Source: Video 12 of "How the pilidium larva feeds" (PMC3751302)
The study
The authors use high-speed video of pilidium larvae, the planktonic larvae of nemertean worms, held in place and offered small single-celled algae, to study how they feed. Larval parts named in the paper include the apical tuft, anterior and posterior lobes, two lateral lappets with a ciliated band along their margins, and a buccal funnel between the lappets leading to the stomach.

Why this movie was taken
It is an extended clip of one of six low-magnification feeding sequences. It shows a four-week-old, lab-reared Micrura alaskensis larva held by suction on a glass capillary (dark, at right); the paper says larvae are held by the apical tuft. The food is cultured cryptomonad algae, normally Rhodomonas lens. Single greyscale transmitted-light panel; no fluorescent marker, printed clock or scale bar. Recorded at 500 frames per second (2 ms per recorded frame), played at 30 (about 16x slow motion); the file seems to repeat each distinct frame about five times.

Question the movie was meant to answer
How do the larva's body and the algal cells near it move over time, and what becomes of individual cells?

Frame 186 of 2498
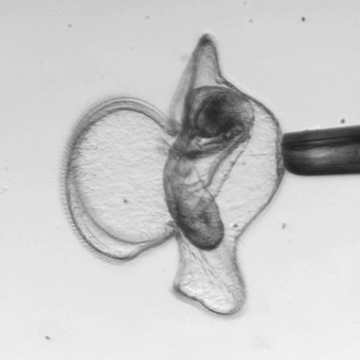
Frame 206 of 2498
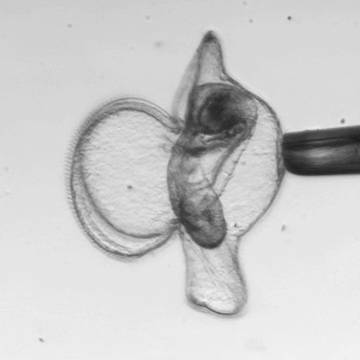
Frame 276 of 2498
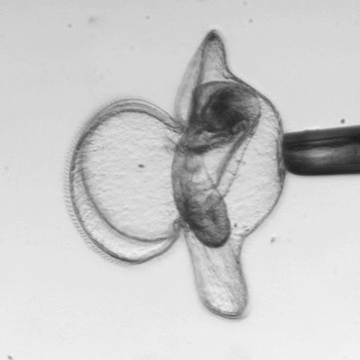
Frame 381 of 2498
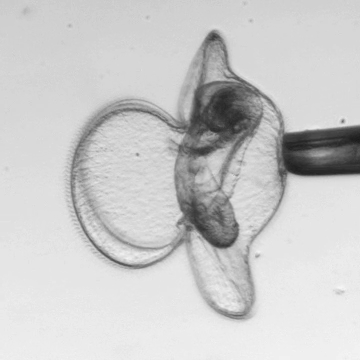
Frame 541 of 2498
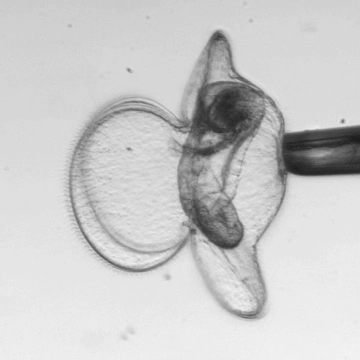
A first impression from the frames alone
The larva reshapes whichever edge an alga has just reached, at a different site in each of two captures. Seen: after an alga clears the oral edge of the probable anterior lobe, that lobe opens within about 10 ms into a wrinkled hood (frame 186). About half a second later a second alga shows beside the stomach-end lobe, and about 8 ms later the lappet margins there buckle and lift (frames 1446-1466) while the anterior lobe does not flare. In both events the alga rushes inward as the space opens. Inference: the larva senses single cells locally, controls muscle locally, and draws the cell in with water sucked into the opening. Contact is not resolved and there are only two events, so coincidence or sensing of flow is not excluded.

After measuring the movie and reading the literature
Larva recaptures an escaped algal cell
A nemertean larva bends its margin near an alga that has reached its edge, and the reported second capture is most probably the same alga being caught again after it jumped out, as the source paper already describes.

A pilidium feeds by snapping at single algal cells. The first reader saw two snaps at different sites and proposed that the larva senses a cell locally and moves the margin there. Both snaps are real (2 of 2 large episodes), but the account needs three corrections, and the paper already reports the result.

The limits come first. Contact cannot be resolved here, and bead, killed-cell or calcium tests could not be run. Thirty-five alga track segments came within 12 pixels of the projected outline and 34 had no large flare. Depth is unknown and some are outgoing streams, but nearness in the image does not predict a snap.

In the first snap an alga leaves the anterior lobe's edge at frames 126-131, nearly stalls, and then the lobe wrinkles open. Lobe and adjoining lappet move first, at frame 151. In the second, motion starts in the lappet by the posterior lobe at 1426-1431 while a cell lies on that lobe's edge. The left lappet and anterior lobe also move within about 10 ms, so the response is local in shape more than in motion.

The first correction is identity. The 'second alga' does not arrive from the water. A cell in the buccal funnel jumps back after frame 1361, emerges by the posterior lobe by about 1416 and is in the vestibule by 1441. It is faint around 1076-1101, so identity with the first catch is strongly supported, not seamless. The caption says the same: the cell escaped between the buccal ridges and was recaptured. Figure 6F shows a bead leaving by a similar route.

The second correction is order: by frame 1446 the cell was already inside. The third is time. A second copy of the first event, sampled differently, aligns at slope 1.009 per file frame, and Figure 2F intervals fit 2 ms per file frame. Lags are therefore tens of milliseconds and the snaps about 2.6 s apart.

Of five other low-magnification clips, four show a cell at or approaching the margin by onset, and three a clear site match; clip 1 is diffuse and clip 4 unresolved.

Local detection and flexure remains the best explanation for these tethered larvae, at about 80%. Sensor, suction and muscle control are inferred here; the paper supports them with a pause at non-beating cilia and muscle anatomy. Figure 2 is titled for independent deformation of any part of the band. The finding is sound in outline and not new.

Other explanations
1. Two different algae (first reader): about 5%. Against: stepwise path out of the funnel and the Video 12 caption. For: the cell is faint at 1026-1126 and was lost at 1076-1101, and my tracker failed inside the vestibule.
2. Coincidence with spontaneous twitching: about 8%. For: algae are near the outline most of the time (35 segments in about 5 s), and clips were chosen for captures. Against: site match and capture in both large episodes.
3. Flow or chemical sensing instead of contact as trigger: not excluded, about 15% (overlaps with the main explanation).
4. A whole-larva response that only looks local: about 10%. For: in event 2 other regions move within 10 ms. Against: the opened region and its shape differ between events.
5. Passive opening by fluid: about 2%.
6. Artefact (splice, drift, focus): about 1%; no cut in the trace at the events.
Specific counterexample: an alga crossing the projected upper lappet edge in sharp focus at 1186-1211 gave no flare, though in Video 4 clip 2 a cell on a similar projected course is followed by opening there. Depth is unknown in both.

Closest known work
PMC3751302 (opened): same movie, same local flexure, same proposed sensor and suction, same recapture. Nothing is left as new except corrections to the first reader's cell identity, order and timing. PMC3670813 (opened): collar-bearing marginal sensory cells linked to the marginal neurite bundle in all four lobes of the Lineus albocinctus pilidium, a plausible substrate; anatomy only, and it notes none of these cells at transitions between lobes. PMC4017827 (opened, passages only): larval growth; only a citation of the source paper matched. Actinotroch hood lifting is cited by the source paper as an analogous contact-triggered gulp; not opened.

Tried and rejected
Automatic tracking in the vestibule failed, locking onto lappet texture near y = 258; identity from frame 181 to about 901 rests on seeing the cell in frames (overview sheets). One seed in a check (frame 181) was wrong. The first pass count used too loose an outline and missed event 1; the second recovered event 1 but still breaks tracks and cannot give depth, so no response rate is claimed. The first script for the cell track crashed. A cilia spectrum gave no usable frequency. My earlier statement that clip 4 deforms beside the incoming cell is withdrawn. Three of five possible other movies were not opened.

